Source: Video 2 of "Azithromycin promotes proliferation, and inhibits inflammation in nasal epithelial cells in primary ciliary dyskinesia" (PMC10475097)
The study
The authors grow nasal epithelial cells from healthy donors and from patients with primary ciliary dyskinesia (PCD), a genetic disorder of motile cilia, carrying mutations in DNAH5, DNAH11 or CCDC39. They measure cytokine production and basal cell growth, with or without lipopolysaccharide and azithromycin.

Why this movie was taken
It is one of four representative recordings, one per genotype (WT, DNAH5, DNAH11, CCDC39), made to check that the cultures had differentiated and to evaluate ciliary motility. Cells were brushed from the nose, expanded, then kept at an air-liquid interface for 21 days. This movie shows multiciliated cells from the DNAH5 donor (c.10815del and c.13309del; aged 3 years, no infection at sampling); differentiation was checked before the drug treatments. High-speed video microscopy, greyscale, single panel, no fluorescent marker. 27 frames, 640 by 480 pixels; frame rate and scale are not given, and no clock or scale bar is visible in the frames supplied.

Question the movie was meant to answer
Are multiciliated cells present in the DNAH5 culture, and what movement, if any, do their cilia show?

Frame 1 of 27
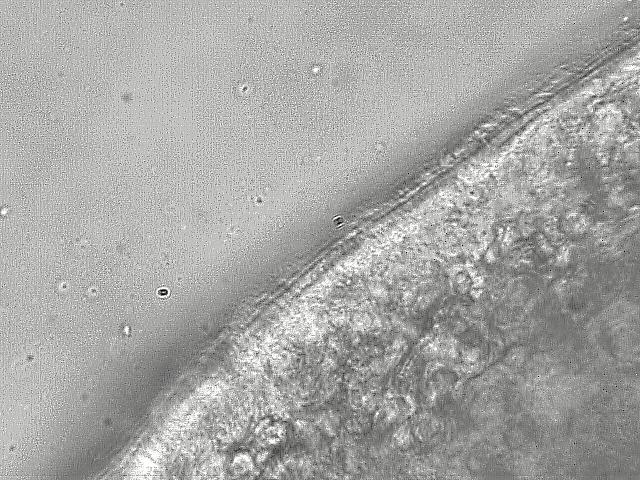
The nasal epithelium is seen edge-on, with its apical surface turned toward open fluid. After 21 days at an air-liquid interface, basal progenitors should have produced a layer that includes multiciliated cells, each carrying many motile cilia built on basal bodies beneath the apical membrane. In healthy airway, dynein arms slide the axoneme's microtubule doublets against each other; the axoneme turns this sliding into bending, and coordinated strokes move mucus. DNAH5 is a heavy chain of the outer dynein arm, the main source of beat frequency and power. Both variants here are single-base deletions, so they probably truncate the protein. In other DNAH5 patients, cilia form at near-normal length but lack outer arms and are immotile or only flicker, because building a cilium does not require this motor.

This culture does appear to have made cilia: a fringe of fine, short projections stands above the paired lines of the apical border, clearest along its upper half and harder to resolve lower down, where cilia may be sparser or out of focus. A single frame cannot separate stalled cilia from beating ones. The coming frames test whether the projections bend, and whether small particles suspended nearby are carried along the surface, as effective beating would do.

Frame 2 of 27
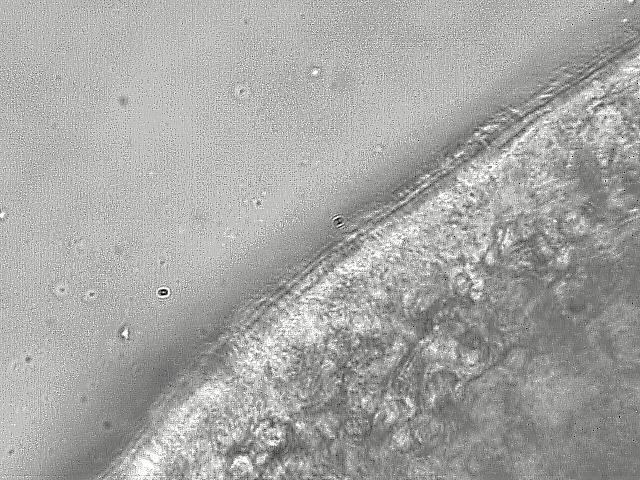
The cilia show no clear stroke over this interval. The fringe along the upper border keeps its lean and height, and its texture changes little more than that of the cell interior. This fits axonemes without working outer arms, but two frames cannot exclude a weak flicker, or beating caught at a similar phase.

The largest event is not ciliary: cells, fringe and fluid all jolt together by roughly a tenth of the fringe's height, probably because the stage or chamber moved. Relative to the cells, most suspended particles also creep a similar small distance toward the lower end of the epithelium. Ciliary propulsion should be strongest next to the surface, yet particles far out move at least as far as those nearer the border, so slow bulk flow in the chamber is the likelier cause. Two dark specks, one just above the border, do not take part in the jolt. They are probably dirt in the optics, and say nothing about flow at the cilia.

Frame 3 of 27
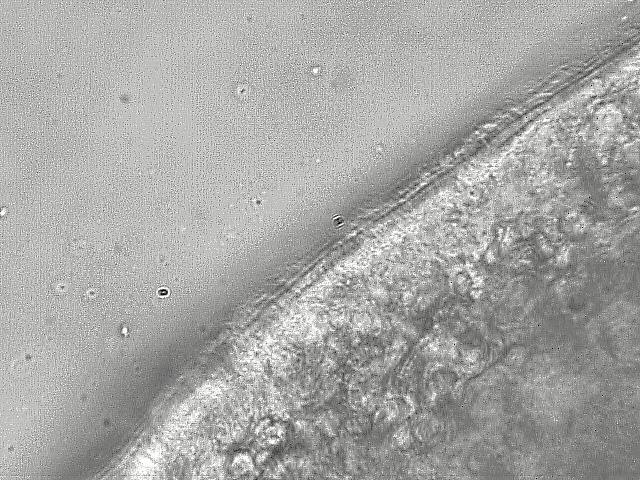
One short stretch of cilia, between the fixed dark speck and the tall tufts of the upper half, gives the first hint of movement. In its middle, the bright row lying against the apical membrane dims, and the stretch as a whole changes about twice as much as the cells beneath. One dimming is not yet a beat, but remaining inner dynein arms could bend a few axonemes this way. The tall tufts keep their lean and height, with no alternation between forward and recovery positions.

The lower stretch of the apical border also carries a faint fringe of oblique projections. Its change here is no larger than that of the cells beneath, so it gives evidence of cilia but not of a stroke. Ciliogenesis was probably not confined to the upper half, as expected when the motor, not axoneme assembly, is affected.

The whole preparation jolts most of the way back, so the last jolt was a shake and not a steady drift. Once that is discounted, the particles make no consistent step, and no ciliary transport appears.

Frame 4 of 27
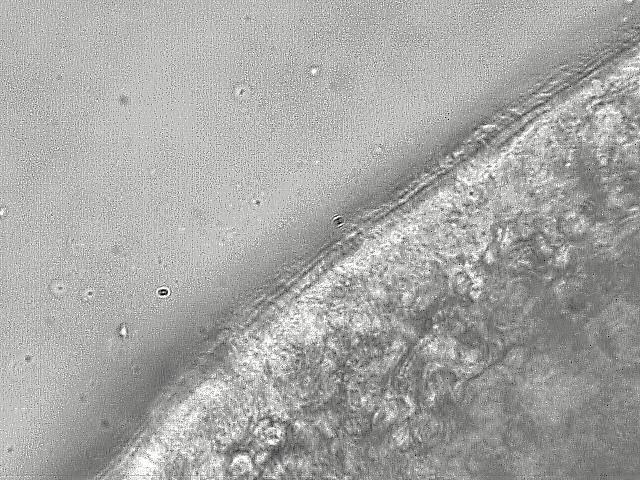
The same short stretch of cilia, between the fixed speck and the tall tufts, keeps changing. In its middle, the bright row against the membrane fades further while brightness rises farther out in the fringe, and at its upper edge the outer row dims as the inner one brightens. Such an exchange between the base and the outer fringe is what a low-amplitude rocking of cilia would give, perhaps driven by inner dynein arms. The cells beneath change only about half as much, little above the noise of the open fluid, so compression is a poor explanation.

The tall tufts keep their lean and height, as expected if axonemes lacking outer-arm force stay near one resting posture. The lower fringe stays faint, and movement there is unproven.

The preparation shifts slightly again, and relative to it most particles creep a little toward the lower end of the epithelium. They show no faster layer next to the surface, so this needs no ciliary work.

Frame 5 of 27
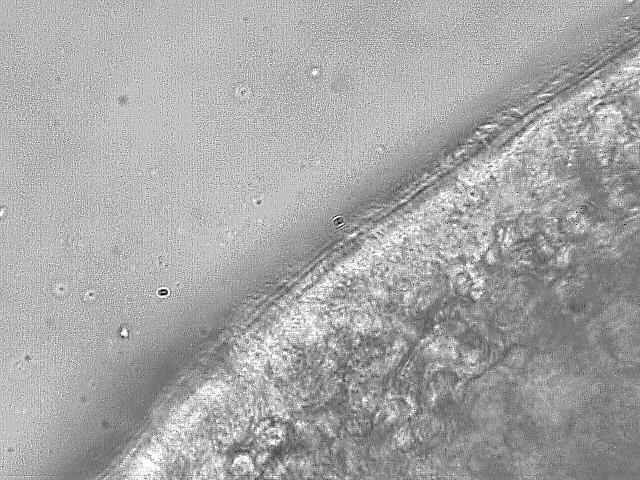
The moving stretch of cilia continues its slow change: at its upper edge the row nearer the membrane goes on brightening, in its middle the row against the membrane stays dim, and at its lower edge the bright row stays against the membrane. Parts of the same stretch are therefore at different stages, so if they are rocking, they do so without tight coordination. The tall tufts keep their lean and spacing as they move with the cells beneath, consistent with axonemes that assembled but lack outer-arm force.

The epithelium shifts by a tiny amount together with its cilia, while the two fixed specks do not, so the preparation itself moves. The particles do not share all of this shift: relative to the cells, most lag slightly toward the lower end of the epithelium. Stage or chamber movement therefore explains part of the particle motion, and slow bulk flow the rest. Neither is faster near the surface.

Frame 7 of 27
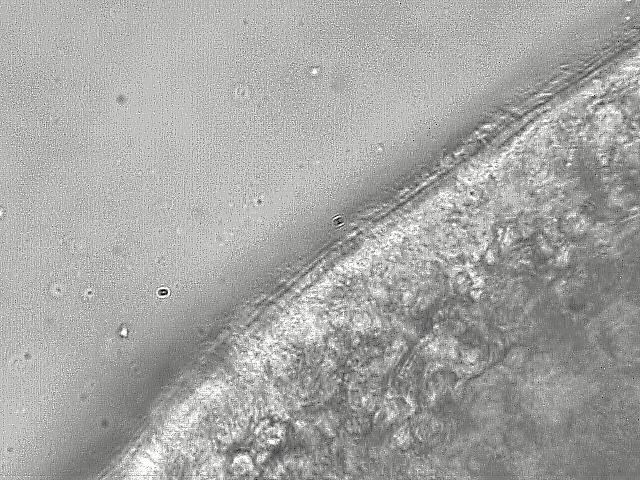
The cilia of the moving stretch now change posture clearly. At its lower edge, the bright row that lay against the apical membrane disappears there and a row of bright flecks stands farther out in the fringe, about halfway up. At its upper edge the opposite happens: the outer row dims and the inner one brightens. The stretch changes more than three times as much as the cells beneath, which stay nearly constant once the small sample shift is allowed for. This is a local ciliary movement, too small to be a full sweep, and inner dynein arms are a plausible motor. It is confined to a length of border about three times the fringe's height, perhaps one or two cells.

The tall tufts keep almost the same lean and spacing, so axonemes held near one posture remain the best reading there.

The free particles step unevenly and in mixed directions relative to the cells, as Brownian jitter would make them. No directed stream runs along the surface.

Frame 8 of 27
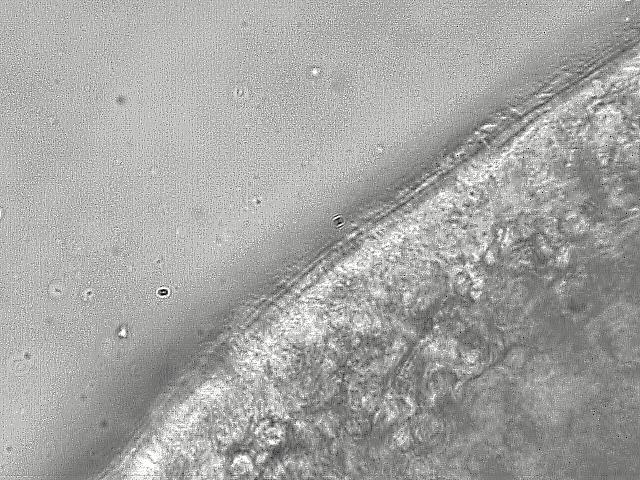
The moving stretch of cilia rocks again: in its middle, the row against the apical membrane brightens strongly, restoring a state it last showed around frame 2, before it dimmed. A posture that is left and regained in one place, while the cells beneath stay constant, is what a repeated flicker requires, so weak residual motility is now likely there. At the lower edge of the stretch, the bright flecks still stand away from the membrane, so its parts remain out of step.

Elsewhere the cilia complete no stroke. The tall tufts keep their lean and spacing, and the fringe beside the fixed speck differs only slightly in sharpness.

Many free particles, including ones far from the cells, creep slightly toward the lower end of the epithelium by unequal amounts. This favours weak bulk flow with Brownian jitter. The fluid near the border shows no faster stream, so the rocking cilia produce no measurable propulsion.

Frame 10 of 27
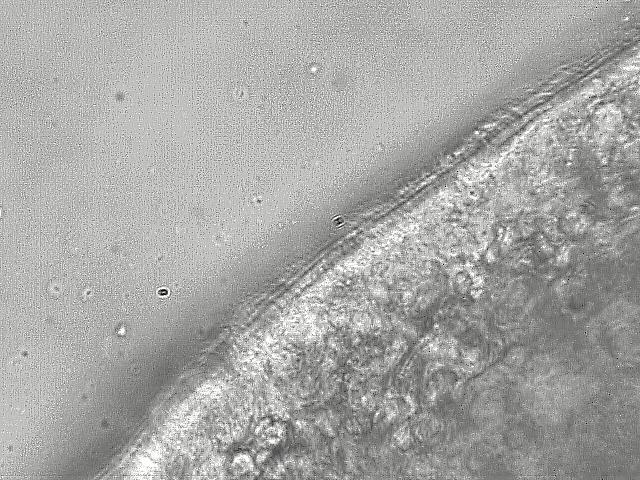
The moving stretch of cilia swings the other way. In its middle, the bright row against the apical membrane dims over these two steps while brightness returns farther out. At its lower edge a dark gap now separates the membrane from bright flecks that stand away from it. The stretch changes more than three times as much as the cells beneath, whose structures match those of frame 1 almost exactly, so this is bending or tilting of cilia and not an image-wide refresh. Its range is small and stays within the fringe, as weak bending by inner dynein arms without outer-arm force might be.

The tall tufts nearer the upper end keep their height and lean. The fine flecks at their tips differ between frames by about twice the change inside the cells, but without a visible order, so a very small flutter there is possible.

The suspended particles move in mixed directions relative to the cells, mostly as Brownian jitter would make them, and no stream runs along the border.

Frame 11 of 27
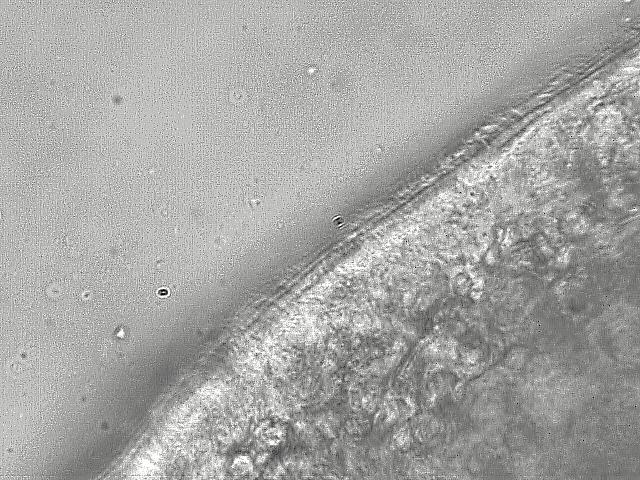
The moving stretch of cilia pauses near one end of its range: in its middle the row against the apical membrane stays dim, and at its lower edge the bright flecks still stand away from the membrane. The tall tufts nearer the upper end show the same short, slanted flecks with much the same lean and height, as expected of axonemes near a resting posture without outer-arm force. Along the lower border the fringe stays faint and shows no resolvable bend.

The whole preparation jolts again by nearly a tenth of the tall fringe's height, carrying cells, cilia and fluid together, and this accounts for most of the change in fine texture inside the cells. Beyond the jolt, most free particles step toward the lower end of the epithelium. Those far from the surface move at least as far as those near it, so slow bulk flow explains this better than ciliary transport.

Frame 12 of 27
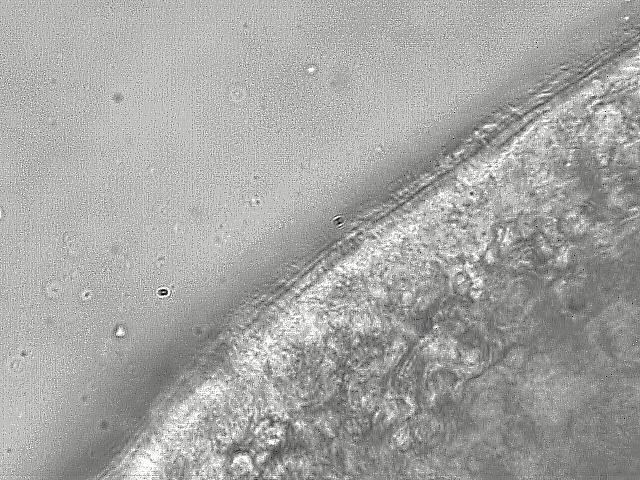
The moving stretch of cilia reaches the far end of its range in its middle: the row against the apical membrane is at its dimmest so far, and the darkness between membrane and outer flecks is wider. At its upper edge the exchange reverses, with the outer row brightening as the inner one fades. The rocking is therefore repeated but not synchronous along the surface, whereas healthy neighbouring cilia beat in coordinated waves. Remaining inner dynein arms are a plausible motor.

The tall tufts keep their lean, height and spacing, which supports axonemes held near one resting posture there. A short oblique streak just below the fixed speck differs little more than the texture of the cells, and is not evidence of bending.

The preparation shifts back slightly. Relative to it, most free particles pause or edge the other way by very small amounts. Brownian jitter fits this, and the cilia show no transport.

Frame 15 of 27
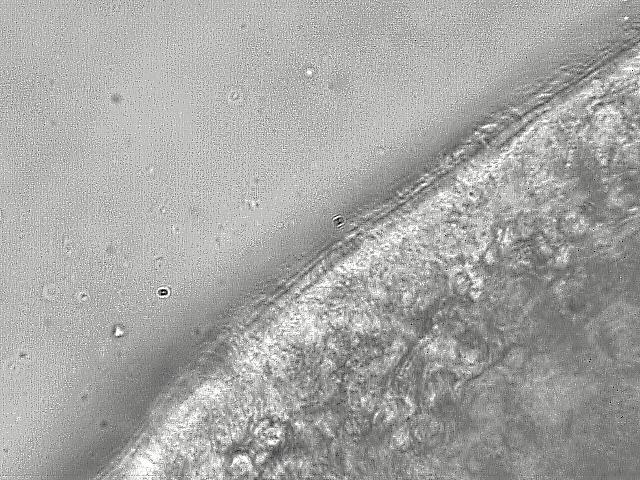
The moving stretch of cilia completes another return. In its middle, the row against the apical membrane brightens step by step until it forms a distinct streak again, as around frames 2 and 8. The bright state has thus recurred in the same place about every six or seven frames, while the cells beneath change only a quarter as much. Regular recurrence argues for active bending, probably by inner dynein arms, because thermal jitter would not keep time. At the upper edge the outer row is bright as well. The swing remains within the fringe and is no full stroke.

The tall tufts keep their place, lean and height. Below the fixed speck the fringe does not visibly alternate.

Many free particles creep along the epithelium toward its lower end relative to the cells, whereas some of those nearest the border hardly move. Fluid slowed by a passive wall would behave this way. Effective cilia should drive the surface layer, so slow bulk flow remains the better explanation.

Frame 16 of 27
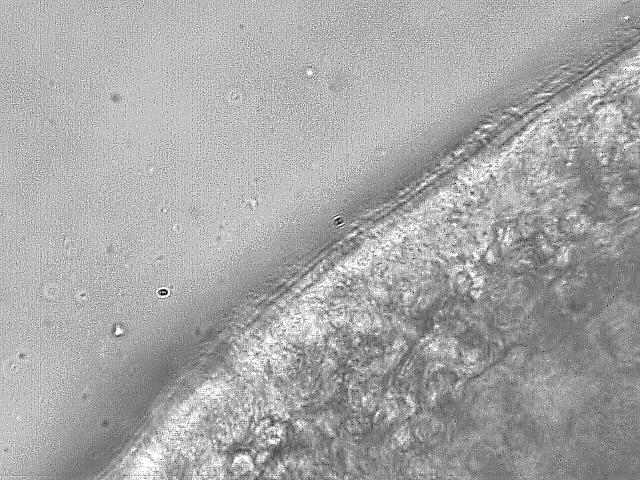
The moving stretch of cilia rocks at its upper edge: the outer row of flecks that was bright in the last frames dims in a single step, and the row nearer the membrane brightens. In its middle, the streak against the membrane is still bright but starting to fade. The change is more than twice that in the cells beneath, so it belongs to the cilia. Inner dynein arms could produce such a quick, small bend. The upper edge lags the middle, so the two parts do not beat as one unit.

The tall tufts hold their lean and height above the apical membrane. Their tips differ slightly, with no swing between two positions.

The preparation shifts slightly toward the upper end of the epithelium, which hides a small particle creep the other way: relative to the cells, most particles still move toward the lower end. With no faster stream along the surface, the cilia show no transport, as expected if they lack outer-arm force.

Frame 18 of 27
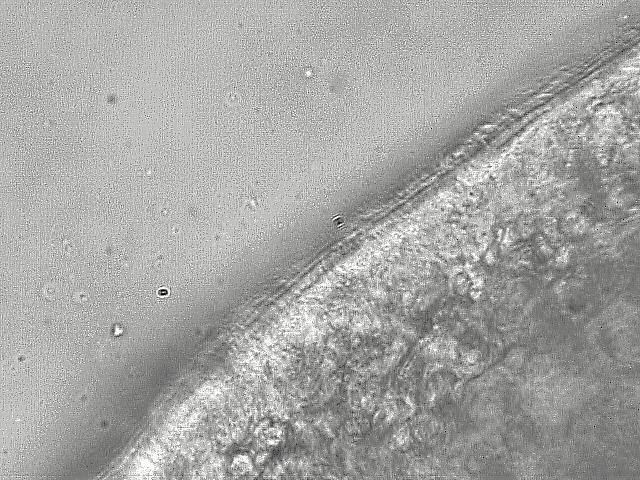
The moving stretch of cilia returns toward the opposite posture. In its middle, the row against the apical membrane dims while brightness appears farther out, as it did after frame 8. At its lower edge, the flecks that had stood away from the membrane since about frame 6 fade, so that part rocks more slowly than the middle. Weak, poorly coordinated bending by inner dynein arms fits both.

The tall tufts stay in the same row with much the same lean and height. Axonemes held near one resting posture for want of outer-arm force still explain this best.

Most free particles move with the small shift of the preparation. Relative to the cells they creep only slightly toward the lower end of the epithelium and by unequal amounts, probably with Brownian jitter. Some of the larger steps occur far from the cells, so slow bulk flow past the surface remains likelier than ciliary transport.

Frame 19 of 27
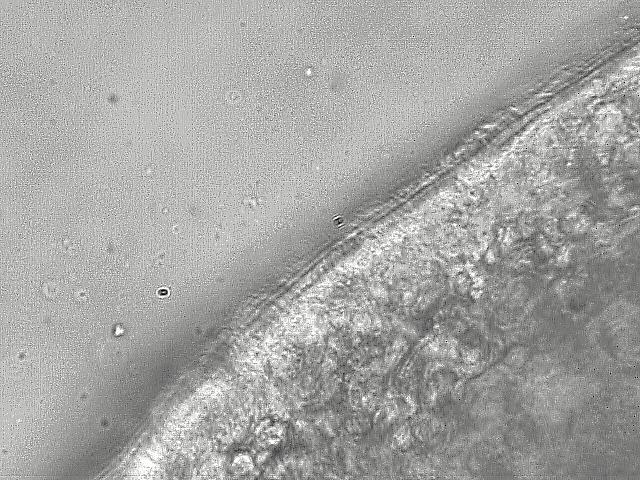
The moving stretch of cilia stays near the dim end of its range in the middle, while at its upper edge the row close to the membrane brightens. The change is over twice that in the cells beneath, so a small residual movement continues. Its parts remain out of step, as weak bending without outer-arm force might be.

The tall tufts keep the same row, lean and height, with their flecks only slightly different. Just below the fixed speck, the fringe shows no swing.

The apparent backward step of many free particles is not a reversal of flow: the cells and cilia move the same way by almost the same amount, so the preparation itself shifts. Relative to the cells, the particles are nearly still, with only small, mixed jitter. Effective cilia should sustain one direction along the surface, and no such stream appears.

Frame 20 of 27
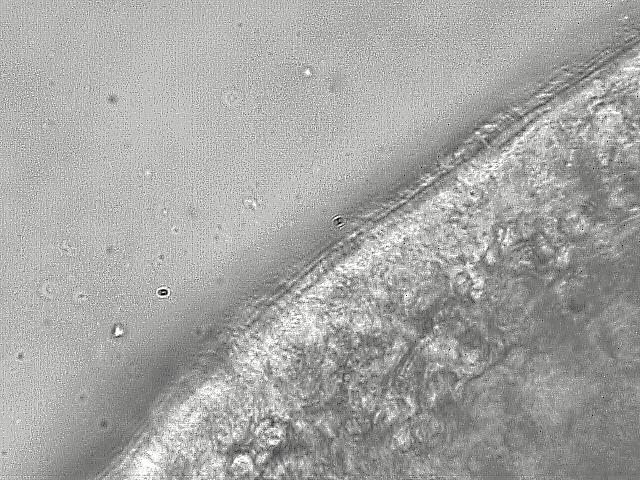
The moving stretch of cilia begins another return: in its middle and at its lower edge, the row against the apical membrane starts to brighten, and at its upper edge the outer row brightens too. For this one step its parts change together, though they were out of step earlier. The change is more than twice that in the cells beneath, so bending by remaining inner dynein arms is a better explanation than compression.

The tall tufts keep their place and height. A tuft's flecks become more compact and a short streak crosses its usual lean. Fringe tips change about twice as much as the cells, so a tiny flutter is possible there, but one appearance does not show a stroke. Below the fixed speck, the fringe stays low and faint.

Most free particles step toward the lower end of the epithelium relative to the cells. Particles far from the cells move as much as those closer in, so the surface shows no sign of driving the fluid.

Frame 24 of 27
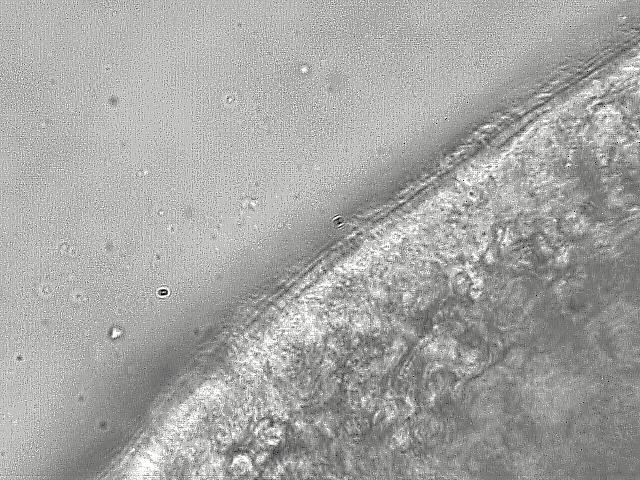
The moving stretch of cilia goes through a bright state and back over these four intervals. By frame 21 the middle and lower edge both show a bright row against the apical membrane. By frame 24 the middle has dimmed again, and at the lower edge the row is fading while flecks reappear farther out. This is the fourth bright state in the middle, after frames 2, 8 and 15, so the cilia rock with a steady period of six to seven frames. The stretch changes more than four times as much as the cells beneath. Sustained timing points to active dynein, probably the inner arms, but the range remains far below a full sweep.

The tall tufts keep the same lean and height as their neighbours, and the crossing streak does not visibly alternate. They remain best read as cilia near one resting posture.

Many free particles creep farther toward the lower end of the epithelium. Several far from the surface move most, so weak bulk flow with Brownian jitter fits, and no faster layer at the cilia indicates propulsion.

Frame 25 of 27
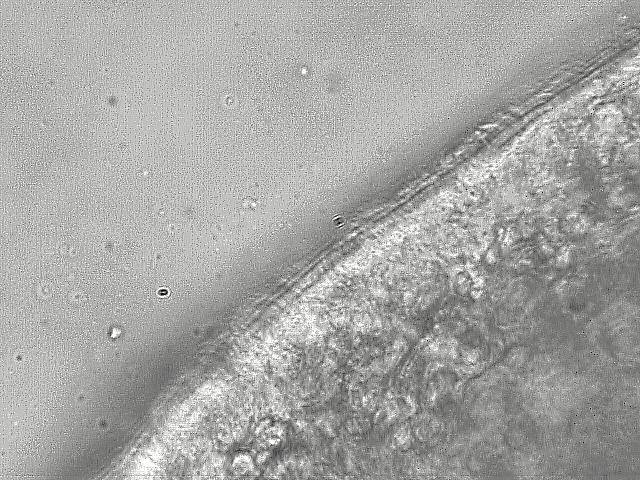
The moving stretch of cilia is near the dim end of its range and changes little in this step: in its middle, the row against the apical membrane stays dark. It still differs between the two frames by about twice as much as the cells beneath, so the pause is a turning point of the rocking more than a stop. The tall tufts keep their base, height and approximate lean. A few axonemes there could twitch under remaining inner dynein arms, since the tips change about twice as much as the cells, but they do not swing between two positions. Below the fixed speck, the low fringe shows no resolvable bend.

The free particles seem almost still only because the preparation shifts the opposite way. Relative to the cells, nearly all of them creep toward the lower end of the epithelium, and those far out move furthest. Slow bulk flow fits this, and no surface stream suggests outer-arm-driven beating.

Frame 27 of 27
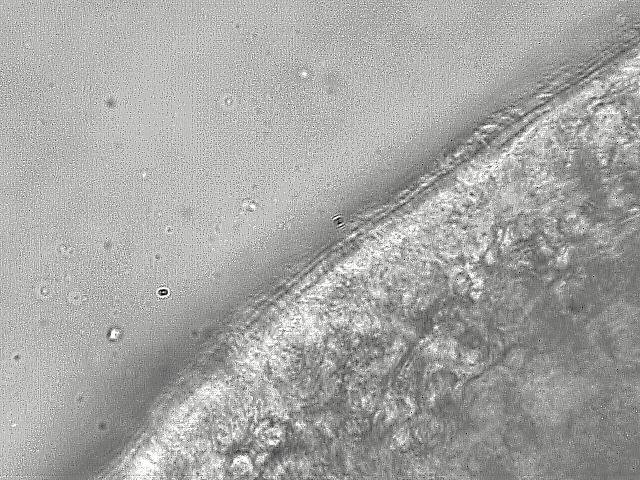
The cilia end the recording still rocking in one short stretch. In its middle, the row against the apical membrane brightens again by the last frame, the fifth such state after frames 2, 8, 15 and 21, while the cells beneath change about a quarter as much. The tall tufts keep their base, height and lean to the end, and the fringe beside the fixed speck also stays in place.

Most free particles again creep slightly toward the lower end of the epithelium relative to the cells. A faint particle close to the border steps about as far as those farther out, which suits weak bulk flow more than ciliary propulsion.

Overall, this culture probably contains multiciliated cells whose axonemes assembled, most of which produce no visible stroke, with a low-amplitude, rhythmic flicker in perhaps one or two cells. That fits loss of outer-arm force with some bending left to the inner arms. The movie does not show the arms themselves, and an unknown frame rate means the true frequency cannot be given.

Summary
In healthy airway, outer dynein arms give the axoneme most of its beating power, and coordinated strokes carry fluid along the epithelium. DNAH5 is a heavy chain of that motor, and both deletions here probably truncate it. The culture nonetheless appears to have built cilia: a fringe of slanted tufts stands on the apical border from frame 1, clearest on its upper half. Most of these tufts keep their place, height and lean to frame 27. One short stretch, between the fixed dark speck and the tall tufts, does move. In its middle, a bright row forms against the apical membrane around frames 2, 8, 15, 21 and 27 and dims in between, a period of six to seven frames. The cells beneath change far less, so this is ciliary rocking and not compression.

The whole preparation shakes by up to about a tenth of the fringe's height. Relative to the cells, most free particles creep toward the lower end of the epithelium and slightly away from it, typically by less than half the tall fringe's height over the movie. Slow bulk flow with Brownian jitter fits this better than ciliary transport.

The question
Multiciliated cells are probably present, though individual cilia and cell boundaries are not resolved and the lower stretch is less certain. Most cilia show no recognisable stroke, but one stretch about three fringe heights long, perhaps one or two cells, flickers rhythmically with a small range. No fast surface stream appears. The culture is therefore best described as mostly immotile with residual, ineffective movement. In a review of DNAH5 patients, 58 of 83 had immotile cilia and 25 had dyskinetic cilia, including minimal residual or stiff movement [PMC11874857]. The beat frequency cannot be given because the frame rate is unknown, and a fast beat could be mistaken for a slower one. The movie cannot show that DNAH5 loss is the cause.

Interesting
Only one short stretch clearly rocks. Its cells may retain more inner-arm activity, or their cilia may simply lie in better focus. That the movement is real is highly certain; its motor is a guess. Faster recording through focus, then staining the same cells for DNAH5 and inner-arm dyneins, would test it.

Parts of that stretch are out of step, and its lower edge rocks more slowly than its middle. Without outer-arm force, cilia may drive too little fluid to entrain their neighbours. Confidence is low. Raising fluid viscosity or imposing flow and measuring phase between neighbours would test it.

The tufts share an oblique lean although most do not beat. Planar cell polarity may orient cilia without flow, or the fluid drift may bend them passively. Confidence is low. Reversing the flow and comparing basal-foot orientation by electron microscopy would separate these.

Several particles nearest the border travel less than those far out, though one near-border particle keeps pace. A nearly still ciliary layer could act as a wall that drags on the fluid. Confidence is moderate, because particle depth is unknown. Tracking beads at known depths, beside wild-type and chemically arrested cilia, would test it.

